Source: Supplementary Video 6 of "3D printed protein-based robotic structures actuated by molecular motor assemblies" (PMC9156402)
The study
The authors print micrometre-scale objects from a bovine serum albumin (BSA) hydrogel by two-photon polymerization, with rose bengal as photoinitiator. They coat them with biotinylated actin filaments held by neutravidin, add filaments of rabbit skeletal muscle myosin II and ATP, and study what the coat does to the object. There are no living cells.

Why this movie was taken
It belongs to the tests of more complex shapes. The object is a printed hand: a palm panel with five attached fingers. The connections between the finger segments and the palm are soft joints. Myosin filaments with 0.5 mM ATP were added, and imaging started immediately afterwards according to the methods. Red is taken to be fluorescence of the hydrogel itself, as stated for similar images in the paper; the actin and myosin are not shown. Single panel, confocal microscopy, 5 frames; the printed clock runs from 0.0 to 2.0 min. Scale bar 10 µm.

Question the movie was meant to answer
Does the shape of the printed hand change over time with the motor coat and ATP, and if so, in which parts and how?

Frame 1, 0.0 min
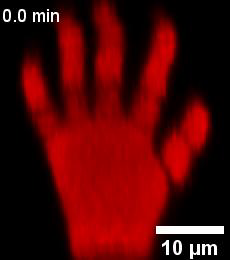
The system is a passive protein hand wearing a motor skin. The palm and finger segments are cross-linked BSA hydrogel, and biotin–neutravidin links tie actin filaments to the surface. Myosin II assembles into bipolar filaments with heads at both ends, so one filament can bind several actin filaments and, using ATP, slide them against each other. In anchored actin networks this sliding becomes contractile tension, which here should be passed to the gel. The gel resists elastically, so bending should concentrate at the soft joints while the stiffer palm and segments hold their form. The experiment asks whether the coat can produce such localized movement.

At the start, the hand is open: four fingers extend separately from a broad palm, and the two-segment thumb lies out to the side. The middle finger reaches the edge of the field, so its full length is not seen. Hydrogel fluorescence is weaker at the bases of the ring and middle fingers than in the segments beyond, consistent with less dense or thinner gel at the joints. The solid centre of the palm is dim too, however, so these parts may simply lie partly outside the focal plane. The dark gap between thumb and palm probably hides a faint or out-of-plane joint. Actin and myosin are unseen, so motor activity must be inferred from deformation. With myosin only just added, this is the earliest reference shape, though not necessarily a force-free one.

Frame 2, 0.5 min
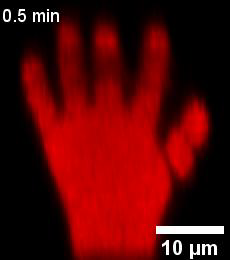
The motor coat is probably already flexing the fingers, within half a minute of the first image. The middle finger loses at least 3 µm of its visible length, the ring and index fingers roughly 1 µm each, and the index fingertip swings about 1.3 µm toward the middle finger. The palm keeps its outline and the little finger its reach, so the hand is not shrinking as a whole. Signal falls by a third to a half along the shafts of all three long fingers but stays stronger near their tips, most clearly in the middle finger. This fits fingers arching out of the imaging plane, with the middle finger's end segment tilted toward the optical axis.

My guess is that myosin tension on the anchored actin is bending the compliant joints. However, the palm and most finger bases brighten by about a fifth while the shafts fade, and the thumb base shifts slightly, so a change in focus or tilt of the whole hand may contribute. That brightening favours the view that the dim bases were mostly out of plane rather than made of less dense gel.

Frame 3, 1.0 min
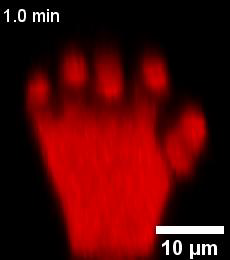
The fingers are now curling strongly, and the movement has sped up. The outer ends of the middle, ring and index fingers each retreat by 4–5 µm in this half minute, against roughly 1 µm for ring and index in the previous one, and the little finger, still until now, loses 2–3 µm. The middle finger leads: its brightest part has moved about 7 µm, from the outer end to the side facing the palm, as if the end segment were folding back. The ring and index fingers now show a bright end segment cut off by a dim stretch, the stage the middle finger had reached earlier. The thumb tip moves inward by about 1 µm.

The main palm keeps its outline and brightness while the finger bases beside it dim again, so a focus change alone is now less likely. Tension in the actomyosin coat is probably bending the soft joints while the broad palm resists. The acceleration may reflect myosin still arriving and binding actin, though neither is visible here.

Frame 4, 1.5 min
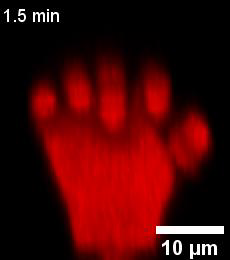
The hand keeps closing toward a fist, now with the palm's finger side beginning to take part. The inner end of the middle finger's bright segment advances about 5 µm, into the place the palm's finger-side edge occupied before, while its outer end retreats only about 1 µm, as if the end segment now folds over a bend that is itself almost still. The ring and index segments brighten and lengthen on the palm side, as the middle finger did half a minute ago. Their inner ends advance about 4 µm, but their outer ends retreat only about 2 µm, less than half of the previous step. The little finger moves about 2 µm and the thumb tip just under 1 µm.

The palm drifts sideways by roughly 0.7 µm without narrowing, so the fingers' sideways shift is mostly drift. Its bright area retreats 3–4 µm beside the finger bases and the corners at the wrist dim as well, probably from bending or tilting out of the plane, so the palm is less unchanged than I noted. Tilt alone would not easily give such unequal travel of inner and outer finger ends. Sustained actomyosin tension bending each joint separately, perhaps with differing joint stiffness or motor coverage, fits better.

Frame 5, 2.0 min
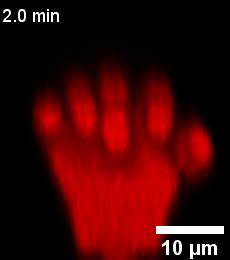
The hand is still closing when the movie ends, and the palm's share of the movement has grown. The bright inner ends of the middle, ring and index fingers advance about 3.5 µm each, so the middle finger slows from its earlier 5 µm and the other two slow slightly, and all three outer ends retreat by a similar 1.5–2 µm. The ring finger slants toward the middle one. The little finger's bright segment moves about 2.5 µm and the thumb almost 2 µm, both faster than in the previous half minute.

The palm's finger-side edge dims further and retreats by another 3–4 µm, whereas its wrist end hardly shifts. The palm is therefore probably bending or tilting and carrying all the digits with it, so some travel I credited to separate joints belongs to the palm. The nearly equal travel of the three long fingers fits this.

Continued actomyosin tension could cause both movements, with the thick palm yielding more slowly than the thin joints. The long fingers have slowed since their fastest curling, but no plateau or recoil appears, so the force balance is not yet reached. In free contractile actomyosin sheets too, speed rises to a maximum and then decays until gel elasticity balances the motors (PMC6018151). Without depth views or a myosin-free control here, motor-driven curling remains an inference.

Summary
The hand is a passive BSA hydrogel carrying a motor coat. Myosin II filaments use ATP to slide anchored actin filaments, putting the coat under tension, and the gel resists elastically, most weakly at its soft joints. The coat is not imaged here, so its role is inferred.

At 0.0 min the fingers are extended. By 0.5 min the middle finger has lost at least 3 µm of visible reach while the little finger has not moved. Curling is fastest from 0.5 to 1.0 min, when the long fingers lose 4–5 µm each and the middle finger's bright end shifts about 7 µm toward the palm. By 1.5 min the outer ends slow to 1–2 µm per half minute while the bright end segments sweep on toward the palm, as if folding over a bend, and the finger side of the palm begins to dim and retreat. By 2.0 min all digits are still moving inward and the palm's finger side has retreated 3–4 µm more, so the palm is probably bending or tilting too. No plateau or recoil appears. Probably the joints yield first and the thicker palm later.

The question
The movie answers partly. The hand's shape clearly changes: comparing 0.0 with 2.0 min, the outer ends of the ring and index fingers retreat roughly 9 µm, the middle finger at least 10 µm (its tip starts at the edge of the field), the little finger about 5.5 µm and the thumb about 3.5 µm. Fingers change first (0.5 and 1.0 min), and the palm's finger side follows (1.5 and 2.0 min), while its wrist end moves least. How it changes is less certain. Fading shafts and bright segments approaching the palm fit curling out of the imaging plane, but one plane gives neither joint angles nor bending direction, and palm tilt adds to the digits' travel.

Without a control lacking myosin or ATP, this movie alone cannot assign the motion to motors. The paper's photoactivation movie (Supplementary Video 8) helps: a hand on a printed arm keeps its shape for the minute shown before caged ATP is released by light, is folded in the next frame 2 min later, and then holds still. That supports an ATP-driven cause, although no light-only control is shown there.

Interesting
1. All the fingers appear to fold the same way. A uniform contracting skin would mainly compress a symmetric beam, and buckling would leave the direction to chance, so the joints or their coat may differ between faces, for example in gel density or access to myosin. The robotic-arm movie (Supplementary Video 7) also shows the digits curling together to one side. I am moderately confident of the shared direction, but the cause is a guess. Three-dimensional stacks with labelled actin and myosin, and hands printed upside down, would test it.

2. The digits do not move together: the middle finger leads and later slows, while the little finger and thumb start late and are still gaining speed at the end. Longer levers could exaggerate equal bending, coating and joint stiffness could differ, or the late movement could be mostly palm tilt. The order is clear in this one hand. Repeats measuring joint angles, with fingers of equal length, would separate these causes.

3. The fastest visible feature moves about 7 µm in half a minute, near 0.2 µm/s, whereas skeletal myosin fragments can slide unloaded actin at several micrometres per second in 1 mM ATP (PMC6494787). Load, gel viscoelasticity or myosin arrival may therefore set the pace. The robotic arm, also in 0.5 mM ATP, takes more than 10 min to curl, so the pace seems to depend on the object or its loading as well as on ATP. Confidence is low, because projected motion is not sliding speed. Varying joint stiffness at fixed ATP, or timing finely how a hand folds when caged ATP is released after myosin has bound, would help.

